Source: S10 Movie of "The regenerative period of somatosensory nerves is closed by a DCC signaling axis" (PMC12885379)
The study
The authors use a laser to cut the centrally-projecting axons of dorsal root ganglion (DRG) sensory neurons in living, anaesthetised zebrafish larvae, film what follows, and test what the receptor DCC, cAMP and Rac1 do in it.

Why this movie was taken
It is one condition in a set that manipulates DCC in DRG cells. The larva is 3 days old, heterozygous mutant for dcc (dcc+/–), with a DRG that expresses added DCC tagged with tdTomato, and is bathed in rp-cAMP, a cAMP antagonist. The single greyscale view shows LifeAct-GFP, which labels filamentous actin in sox10-driven cells, including DRG cells and the growth cone; tdTomato is not shown as a separate colour. Side-mounted larva, spinning disk confocal, maximum projection of a 40 µm stack, one frame every 5 min. Filming starts about 0.1 h after the cut. The printed clock runs from 00:00:00 to 18:05:00 (the caption says 23 h). A red open circle, when present, is the authors' mark for the growth cone of the cut axon. Scale bar 10 µm.

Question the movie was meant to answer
In this condition, what do the cut axon and its growth cone do over the hours after injury, and how does the actin signal in the growth cone change over time and with position?

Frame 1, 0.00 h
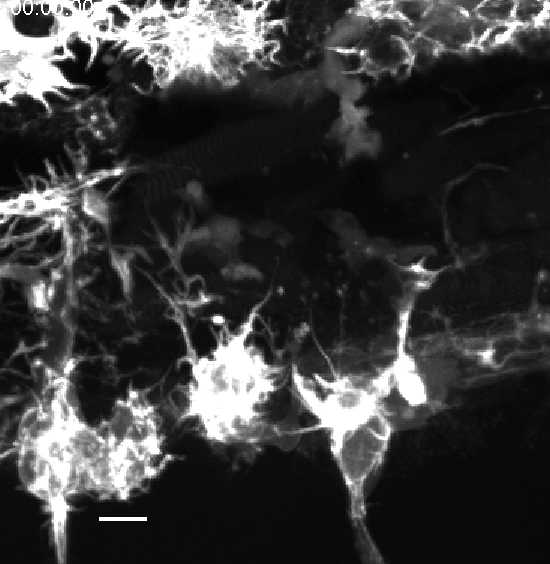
The system is a zebrafish dorsal root ganglion (DRG), whose sensory neurons each send one axon to the skin and a central one through the dorsal root entry zone into the spinal cord. In development, pioneer growth cones cross that boundary using concentrated, invasive actin structures; after injury, re-entry is often poor. DCC, the netrin receptor, can drive actin assembly through Rac1, and cAMP can tune that response. Here one dcc copy is lost, DCC is added back in a DRG, and rp-cAMP opposes cAMP signalling, so the movie probes how the cut axon behaves when DCC is raised while cAMP is blocked.

About 0.1 h after the cut, LifeAct shows actin-rich sox10-lineage cells in a ventral row. One cluster, probably the DRG of interest, outlines rounded cell bodies, sends a thick process ventrally, and has a dorsal stalk ending in a splayed, actin-rich tip about 25 µm above the ganglion. That tip could be the cut central axon's stump, but no author's mark confirms it. Just beyond it a fainter process climbs dorsally and turns along the body axis some 45 µm above the ganglion; it is probably the severed distal axon, still marking the old route. The neighbouring cell bristling with fine protrusions, and the dense cells dorsally, may be glia or pigment-lineage cells, since sox10 labels all of these. One frame cannot show growth or retraction; it sets the baseline for actin at the tip.

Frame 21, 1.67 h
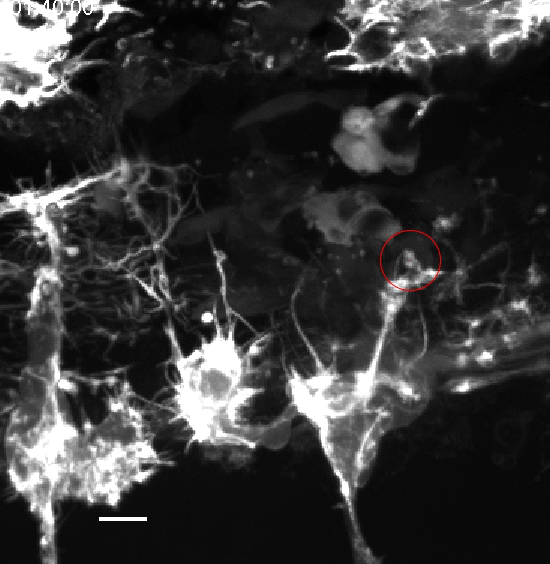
The authors' mark appears at 1.50 h on the splayed tip of the dorsal stalk, which supports the earlier guess that this is the cut axon's growth cone. In the companion movies the mark starts when re-extension begins, yet here the axon has neither died back nor clearly regrown: the tip stays near the same dorsal level, within a few micrometres. Its actin keeps turning over, as the flared edge narrows, reopens, and by 1.67 h becomes a small dorsal loop above a brighter sideways foot. That suggests the cone is assembling actin and probing without yet converting it into advance.

The faint process beyond the cut loses its link to the tip by 0.17 h, then kinks and breaks into beads between about 0.5 and 1.2 h, leaving scattered debris. This fits rapid degeneration of the severed distal axon, although a second, unrelated process is not excluded.

The intensely labelled body at the stalk's base rounds up, collapses abruptly at 1.25 h and is largely gone by 1.42 h, perhaps an injured cell being cleared. Elsewhere, a neighbouring sox10-lineage cell branches its dorsal arbor, and faint cells change shape between frames, possibly migrating immune cells.

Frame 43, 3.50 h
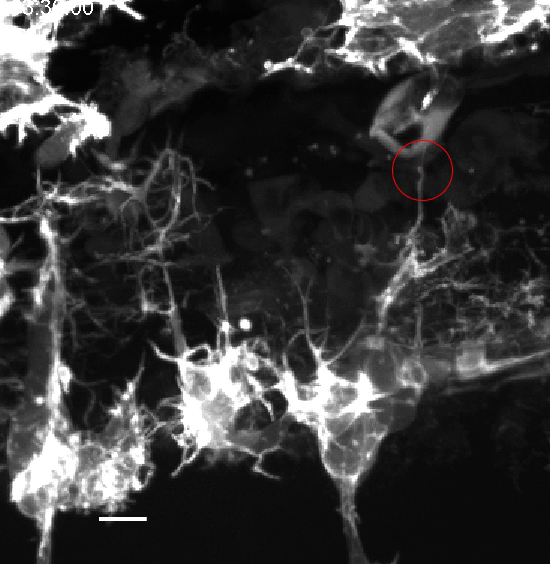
The cut axon has broken its stall and is regrowing, so the earlier reading of actin turnover without advance holds only to about 2.6 h. Until then the growth cone stays near the same level, with actin concentrated in a splayed tip that sends out short branches. By 2.92 h a slender leader has shot about 13 µm dorsally, toward the spinal cord; growth then slows, adding only about 4 µm by 3.50 h, as the tip meets or passes under a faint rounded cell from about 3.3 h.

LifeAct does not travel with the tip at its former strength: signal around the marked cone falls to roughly a third. A compact, briefly forked bright tip rides the leader at 2.92–3.3 h and then fades, while most actin stays at the old branch point and its side branches. The cone has probably switched from a broad, exploratory form to a narrow extending one. Extension is therefore possible in rp-cAMP with added DCC, but this movie alone cannot say which drives it, or whether the tip has entered the cord.

Nearby, the bristling sox10-lineage cell extends a long dorsal process by 2.00 h, then withdraws it.

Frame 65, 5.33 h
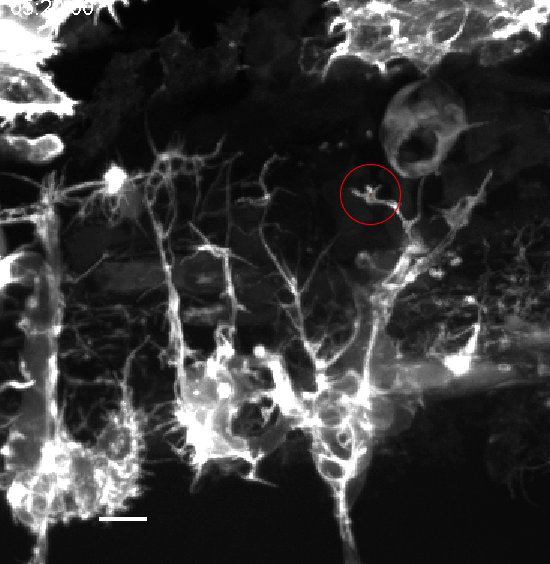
The cut axon now carries two branches: its slender leader falters and recovers, while a second, actin-rich cone grows from the fork below. The leader gains a few micrometres by 3.83 h along the edge of the faint rounded cell. It then shortens from its tip and dims until only a faint stub shows at 4.50 h, as LifeAct builds up at the fork. Within 15–30 min a thread reappears on the same track, and by 4.92 h it bends around the rounded cell, about 20 µm from the fork. Some of the apparent loss may therefore be dimming of a very thin process.

The authors' mark steps down to the fork by 4.67 h and then follows the new cone, which grows sideways and dorsally, about 8 µm by 5.00 h and some 6 µm more by 5.33 h. This tip is short-branched and actin-rich, unlike the leader. The two branches bend in opposite directions along the body axis, at about the level where the severed axon had turned. That could be an attempt at the normal bifurcation of a central axon, though neither branch is shown to be inside the cord.

The stalk's opposite side branch also lengthens dorsally, and a process from the same cluster extends and branches at its tip, so outgrowth is not confined to the marked cone.

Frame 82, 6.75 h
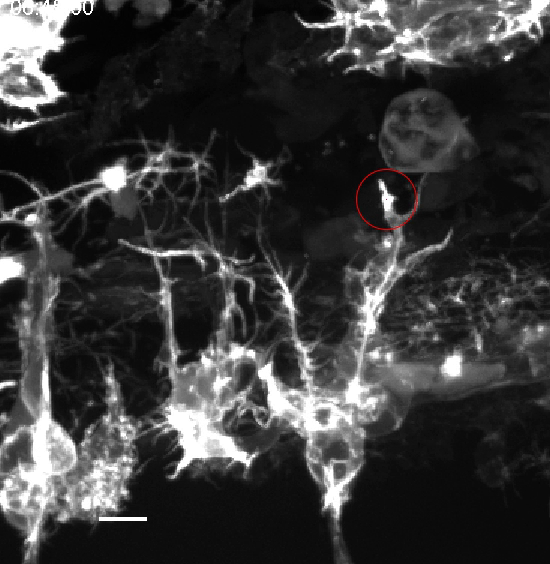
The marked cone gives up its sideways course and gathers actin near the fork instead of advancing, while the slender leader keeps the axon's farthest reach. The lateral tip still probes at 5.58 h and then shortens. A dorsal spike rises beside it from 5.83 h, raising the tip by only 2–3 µm, and the lateral prong lingers until about 6.6 h. By 6.75 h LifeAct fills a compact, bright wedge with one dorsal spike. In developing pioneer axons, actin concentrates in the cone's centre at the entry zone as filopodia retract (PMC6362287); this wedge resembles that state, but no invasive protrusion into the cord can be seen in this view.

The leader runs from the fork to the faint rounded cell, appears to cross it, and emerges on its far side by 5.6–6.4 h, roughly 30 µm in all. It stays thin and dim, so reach does not need a bright tip.

The stalk's opposite branch loses its earlier gain, retracting roughly 14 µm, mostly by 6.00 h, and then holds as a slender process. The neighbouring process from the same cluster condenses its branched tip into a bright star after 6.25 h, so actin consolidation is not unique to the marked cone.

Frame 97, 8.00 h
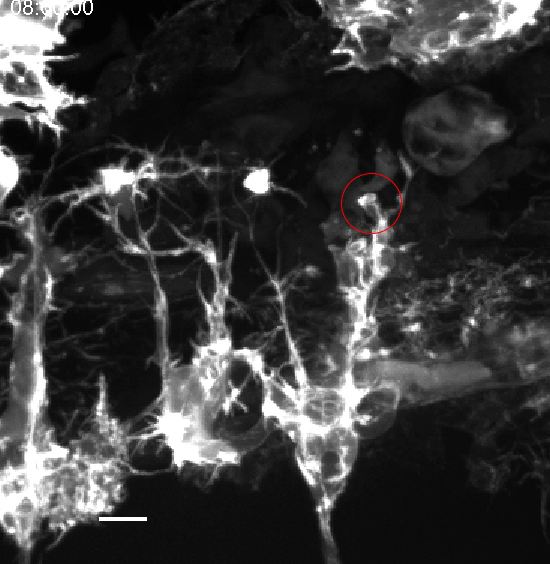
The marked cone does not advance, and its actin becomes more compact. The bright LifeAct wedge loses its dorsal spike and shrinks to a compact tip by 7.58 h, then to a small hook by 8.00 h, with the tip about 3 µm lower. The earlier actin build-up therefore did not lead to growth in this branch.

The slender leader still carries the axon's reach. Its end lies across or over the faint rounded cell, brightening into a club at about 7.4–7.6 h. It then shortens gradually, by roughly 6 µm by 8.00 h, without losing its thread to the fork. From 7.75 h it forks, sending a short second arm dorsally along the cell's edge. The rounded cell shifts at the same time, so contact or dragging could contribute, though the projection cannot show touch.

The stalk's thicker side branch retracts by about 7.33 h while actin brightens along the stalk in lacy, compartment-like outlines. This may be ensheathing glia rather than the axon, since sox10 drives LifeAct in both.

The neighbouring star condenses into a rounded, bright body, and the bristling cell joins the ganglion cluster through an arched process from 7.00 h, although projection could mimic contact.

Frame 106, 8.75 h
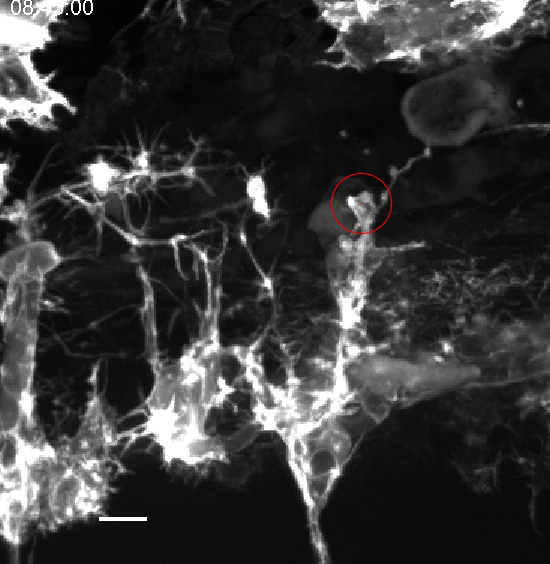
The marked cone still does not advance, but it recovers some actin and reopens. The small hook widens from about 8.33 h into a bright, lobed tip at almost the same dorsal level, once tissue drift is allowed for. It keeps assembling actin under rp-cAMP; what it lacks is further advance.

The slender leader remains continuous as a beaded thread and holds its reach to the edge of the faint rounded cell, ending there in a bright bead. Its second, dorsal arm is withdrawn by about 8.6 h, so the fork resolves in favour of one arm. The rounded cell puts out a ventral protrusion beside the bead by 8.67 h, so contact or pulling is possible, though the projection could mimic it.

A new participant arrives: from 8.33 h a thin process grows in along the body axis from the opposite side, at about the level where the severed axon ran, and gains roughly 7 µm in 25 min. It may be a neighbouring central axon. By 8.75 h about 13 µm separates its tip from the leader's.

Along the stalk, actin gathers into a mid-stalk knot while the lacy outlines above dim, and a side branch reaches about 10 µm. This may be glial remodelling. The neighbouring cluster process concentrates actin in a node while its lower segment thins, probably weakening its link to the ganglion.

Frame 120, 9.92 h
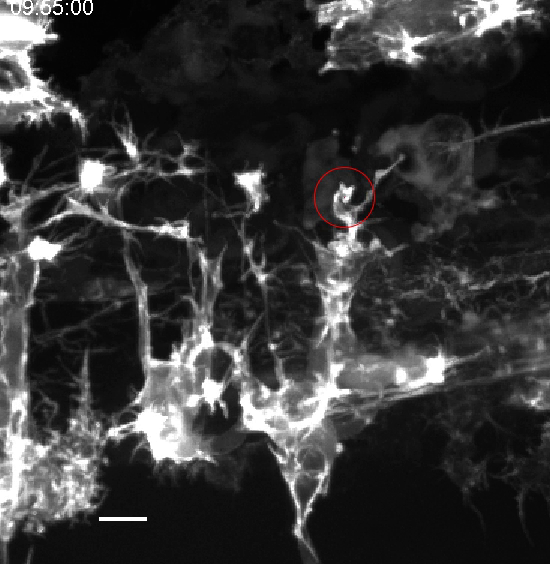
The marked cone remains stalled, reshaping its actin without advancing. The lobed LifeAct tip breaks up into a few bright knobs by 8.92 h, stays compact, and by 9.92 h forms a short upright hook at almost the same level once tissue drift is allowed for. Weak traction or a barrier could explain this, but the cone may also have reached its stopping level near the old axon's turning point.

The slender leader holds its length within a few micrometres throughout, ending at the edge of the faint cell. Meanwhile the process from the opposite side keeps growing along the same line, some 12 µm further by about 9.9 h, and puts out fine filopodia across the faint cell. Its tip now lies within about 5 µm of the leader's. Outgrowth at this level is thus possible in the same bath, at least for this process.

The faint cell spreads ventrally past the leader from about 9.25 h. Its broad, changing protrusions fit a migratory cell, perhaps a macrophage.

The stalk's long side branch is gone by 8.92 h, and its mid-stalk knot disperses into lacy outlines, probably glial remodelling. The neighbouring process keeps its thread to the ganglion, so the weakening I suggested has not severed it. Beside the ganglion, actin gathers at the elongated cell's far end from about 9.17 h.

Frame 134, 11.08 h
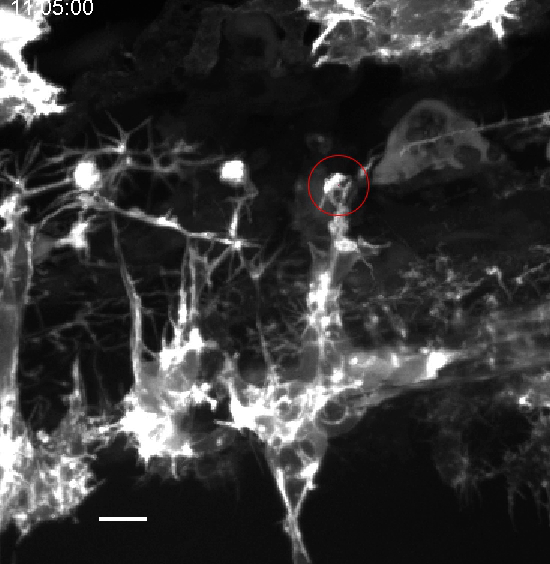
The process from the opposite side now reaches the cut axon's slender leader, while the marked cone stays at its level. Fine filopodia from the incoming process extend past the faint cell to the leader's end from about 10.5 h, and at 10.9–11.1 h the two form an almost unbroken line along the body axis. That may be contact between the regrowing axon and a neighbouring central axon, but a projection cannot separate touching from overlap. The leader itself dims and shortens by a few micrometres as they meet.

The cone keeps spending actin on reshaping. The LifeAct hook folds into a small ring by about 10.5 h, then gathers into a bright knob with short legs by 11.08 h; its slight rise matches tissue drift.

The faint cell withdraws its ventral spread by 10.5 h and becomes a vacuolated dome, consistent with a macrophage, though its identity is unproven.

Neighbouring sox10-lineage processes remain capable of outgrowth in the same bath. From about 10.3 h, one extends roughly 14 µm to meet or cross the neighbouring process, where an actin node forms by 10.92 h. Larva-wide exposure makes general paralysis of actin motility unlikely. Meanwhile the bristling cell's arched bridge to the ganglion disappears around 10.5 h, so that link was temporary.

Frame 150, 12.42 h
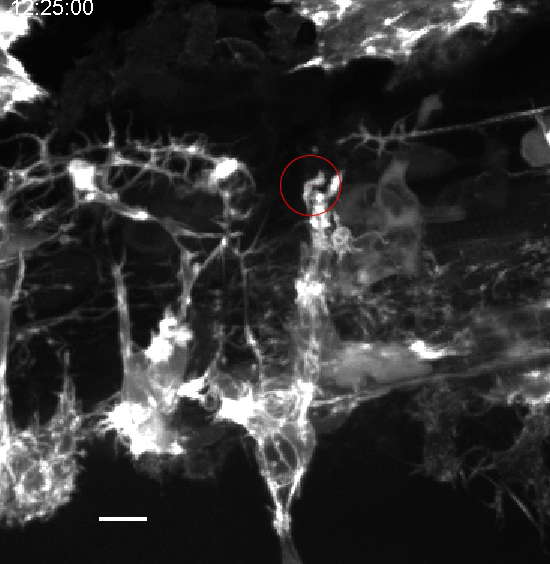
The cut axon stays at its level, and its growth cone again builds up actin and then redistributes it. LifeAct fills a dense knob at about 11.5 h, shrinks by 12.0–12.17 h, then forms two short prongs by 12.42 h, at nearly the same dorsal level. The outer prong is the remains of the slender leader, which has shortened to a stub. Reach thus dwindles slowly in this branch while actin stays concentrated at the cone.

The process from the opposite side turns its tip into a fan of fine branches some 8–10 µm across by 11.3 h, several of which touch or overlap the leader's end. Its branching base then keeps pace with the cone rather than passing it. It may be a neighbouring axon exploring this spot, although the two may lie in different planes.

The dome-shaped cell leaves its perch from 11.33 h, and faint cells appear closer to the stalk, spreading beside it by 12.17 h. This mobility fits macrophages. Meanwhile stalk actin gathers into a mid-stalk node and a small ring forms at the side foot, perhaps glial remodelling or engulfment. The neighbouring cluster's parallel processes thin to one, with actin clumping at their base.

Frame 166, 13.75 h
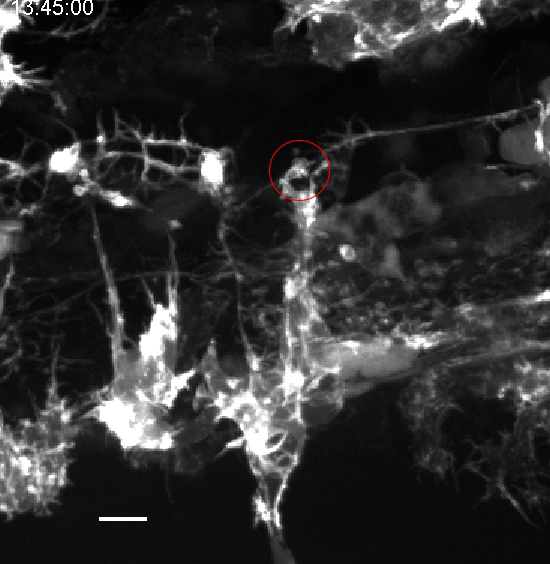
The cut axon holds its level, and its growth cone repeats a cycle of gathering, dimming and reopening. LifeAct condenses to a compact tip by 12.67 h, weakens at 13.08 h, then opens into a ring by 13.75 h; the slight rise mostly matches drift. Actin still reorganises under rp-cAMP without producing advance. The process from the opposite side goes on sampling the cone: its fine branches dip to the thin side branch at 12.9–13.1 h and again meet or overlap it by 13.75 h, so the encounter is repeated rather than fixed, though the projection cannot prove contact.

The ring at the side foot ends as a separate bright body by about 13.3 h, as the vacuolated cell rounds and shifts shape beside it. A shed fragment is likelier than outgrowth, but engulfment is not evident.

The neighbouring sox10-lineage network also loosens: one arm retracts roughly 15 µm from the former actin node. The ganglion's thread shows a gap at 13.08 h and is continuous by 13.33 h, so it either broke and rejoined or briefly dimmed.

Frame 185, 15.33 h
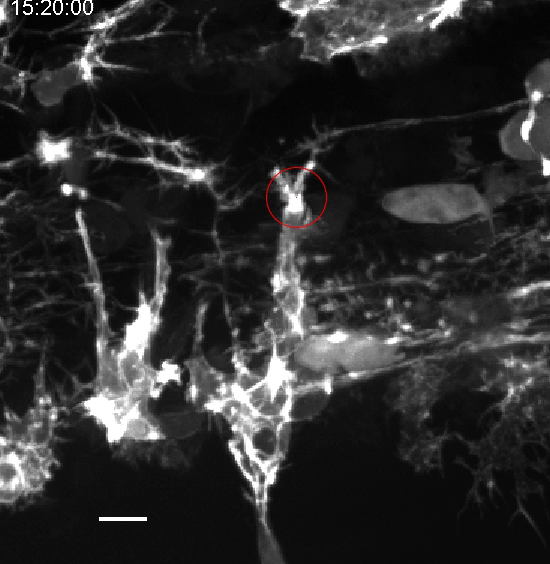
The cut axon holds its level while its growth cone accumulates actin, to the strongest signal yet. The LifeAct ring opens dorsally into a fork by 14.5 h, then gathers into a bright base with two prongs by 14.83 h, a Y that persists to 15.33 h. Signal around the cone averages about 40% more than in the preceding interval and peaks near 15.1 h, although the surrounding tissue dims slightly; parts are saturated, so the rise may be larger. In earlier work, actin spikes in untreated regenerating cones lasted about 26 min (PMC6996490), so an hour or more of concentrated actin is unusually stable. It still brings no dorsal gain: the mark steps ventrally with the bright base and the prong tips drop only 2–3 µm. One prong keeps meeting or overlapping the opposite process.

The stalk's base changes more. A bright column along one edge shortens from 14.5 h and bursts into spikes by 15.08 h, leaving the lower stalk dim and lacy. A glial process probably pulled back; axon breakage is less certain, since fainter outlines still bridge the gap.

The vacuolated cell leaves the stalk, becoming smooth and spindle-shaped. The shed body beside it is gone by 14.0 h, so uptake is plausible but unseen. The neighbouring cluster forms an arched bridge by 14.0 h and loses it by 15.33 h, another transient contact.

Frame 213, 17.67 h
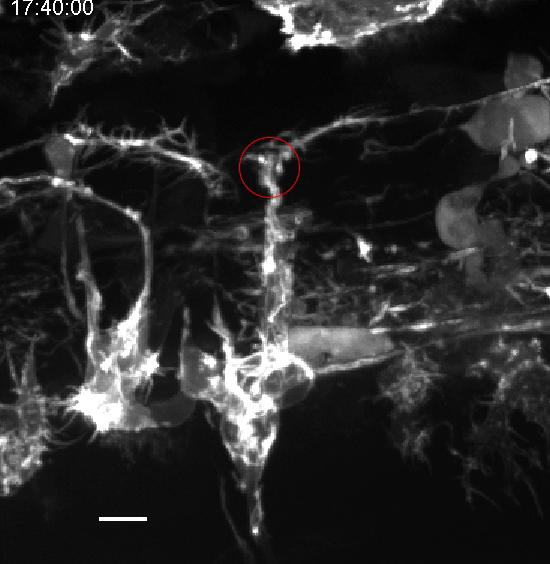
The cut axon holds its level, and its growth cone spreads and then thins its actin rather than growing. The bright LifeAct Y opens into a small cup by 16.08 h, then dims and frays into the short, T-shaped fork seen at 17.67 h. The author's mark climbs back dorsally, but the prong tips rise only as far as the tissue drifts. A fork at this level resembles the bifurcation of a central axon after entry, but its arms are only a few micrometres long and could be filopodia. Below the cone the broad actin outlines draw down by 16.5 h, exposing a slender neck, probably the axon as glia retract. Actin refills the lower stalk by 17.67 h, making the axon breakage I considered less likely.

The opposite process, already overlapping the outer prong, brightens toward the cone after 16.92 h, without visibly drawing it forward.

I called the neighbouring cluster's arched bridge transient; it re-forms by 15.75 h, lapses at 16.08 h, and is present from 16.5 h onward. Its bright star has dispersed by 16.92 h. In the ganglion, actin arcs curve around a rounded cell from 16.08 h, perhaps satellite glia wrapping a neuron.

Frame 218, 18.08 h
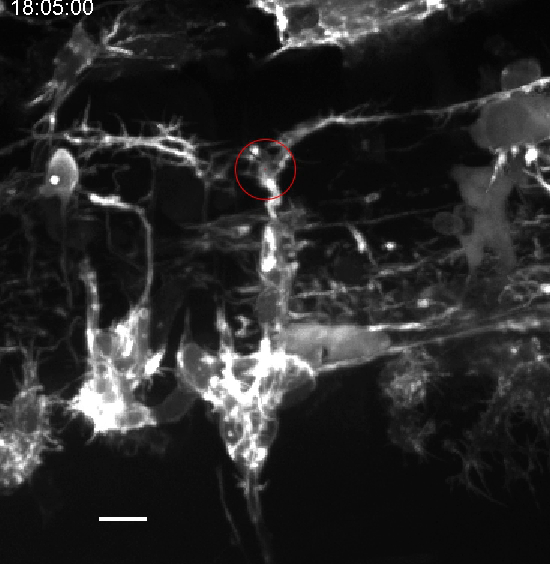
The cut axon ends the recording extended, with its growth cone at the level it reached by about 6 h and actin moving back toward the neck. The T-shaped fork opens into a dim cup by 17.92 h while LifeAct brightens in the neck and mid-stalk; the prong tips stay level, and one still meets or overlaps the opposite process. Over 18 h the axon regrew early, assembled actin repeatedly afterwards, and neither advanced further nor collapsed to the ganglion, as untreated regenerating axons do within a day in earlier work (PMC6996490). Entry into the cord is neither shown nor excluded. A barrier, poor traction or arrival at a normal stopping level could all explain the hold.

The actin refill of the lower stalk was brief: from 17.83 h its bright strand shortens around a dim oval body, perhaps a glial or invading cell. A fainter edge still runs past it, so axon breakage remains unproven.

The neighbouring cluster's arched process loses its far segment by about 17.9 h and pulls away from a rounded cell, leaving a bright dot there. The macrophage-like cell spreads within minutes, so motility elsewhere persists.

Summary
DRG sensory neurons send a central axon dorsally to the spinal cord; after injury, a growth cone must turn actin assembly into traction to re-enter. Here dcc is heterozygous, tagged DCC is added, and rp-cAMP opposes cAMP signalling. A process that was probably the severed distal axon fragmented by about 1.2 h. The cut axon held its level until about 2.6 h, then sent up a thin, dim leader of roughly 17 µm by 3.50 h. The leader dwindled by 4.50 h, re-extended at once, and reached some 30 µm from the fork by about 6 h; it then shortened to a stub by 12.4 h. A second, actin-rich cone grew from the fork by 5.33 h and carried the mark thereafter. The marked tip rose from about 25 µm above the ganglion at 1.5 h to about 41 µm by 5.5 h and stayed near 38–45 µm, cycling through wedge (6.75 h), hook (9.92 h), knob (11.5 h), ring (13.75 h), Y (15.33 h) and cup (17.92 h). A process from the opposite side arrived from 8.33 h and met or overlapped the leader by about 11 h. Glia-like outlines along the stalk remodelled, and probable macrophages moved through.

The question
The cut axon regrows early, then holds its level from about 6 h to 18.08 h without retracting to the ganglion; compare 0.00, 5.33, 9.92, 13.75 and 18.08 h. Growth-cone actin was lowest in the advancing leader (about a third of its earlier value), then climbed with repeated peaks once the cone held its level, reaching its maximum near 15.1 h before declining; saturation makes the peaks minimum values. A projection cannot locate the cord boundary or show invasion, sox10 also labels glia, and tdTomato is not distinguishable. In single companion larvae, the cone under rp-cAMP without added DCC also climbed and held, whereas the DCC-added dcc+/– larva in DMSO peaked near 9 h and fell back. That fits rp-cAMP favouring persistence and makes blocked cAMP a poor explanation for the stall, but one larva per condition cannot establish it.

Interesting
1. Reach and actin concentration separate: the longest branch was dim, while bright tips held still. Actin may be assembling without clutching to adhesions; in cultured neurons DCC links actin flow to substrate-bound netrin (PMC10875621). Alternatively, these are entry-zone concentrates like those of developing pioneers (PMC6362287), lasting longer than the roughly 26 min spikes of untreated regenerating axons (PMC6996490). The pattern is fairly clear but the cause is a guess; actin flow, adhesion markers and a rotated view of the cord edge would test it.

2. The cone stopped near the level where the presumed severed axon had turned along the body axis, and its branches bent in opposite directions there at 5.3–5.9 h. It may have reached the entry zone and begun to bifurcate rather than simply failed. I have low-to-moderate confidence; a cord-boundary marker and z-sections would decide.

3. The opposite process grew roughly 20 µm or more along that level between 8.33 and 10.9 h and then stayed with the cone. It may be a neighbouring central axon. I have moderate confidence in the meeting, low in identity or true contact; single-neuron colours would test both.

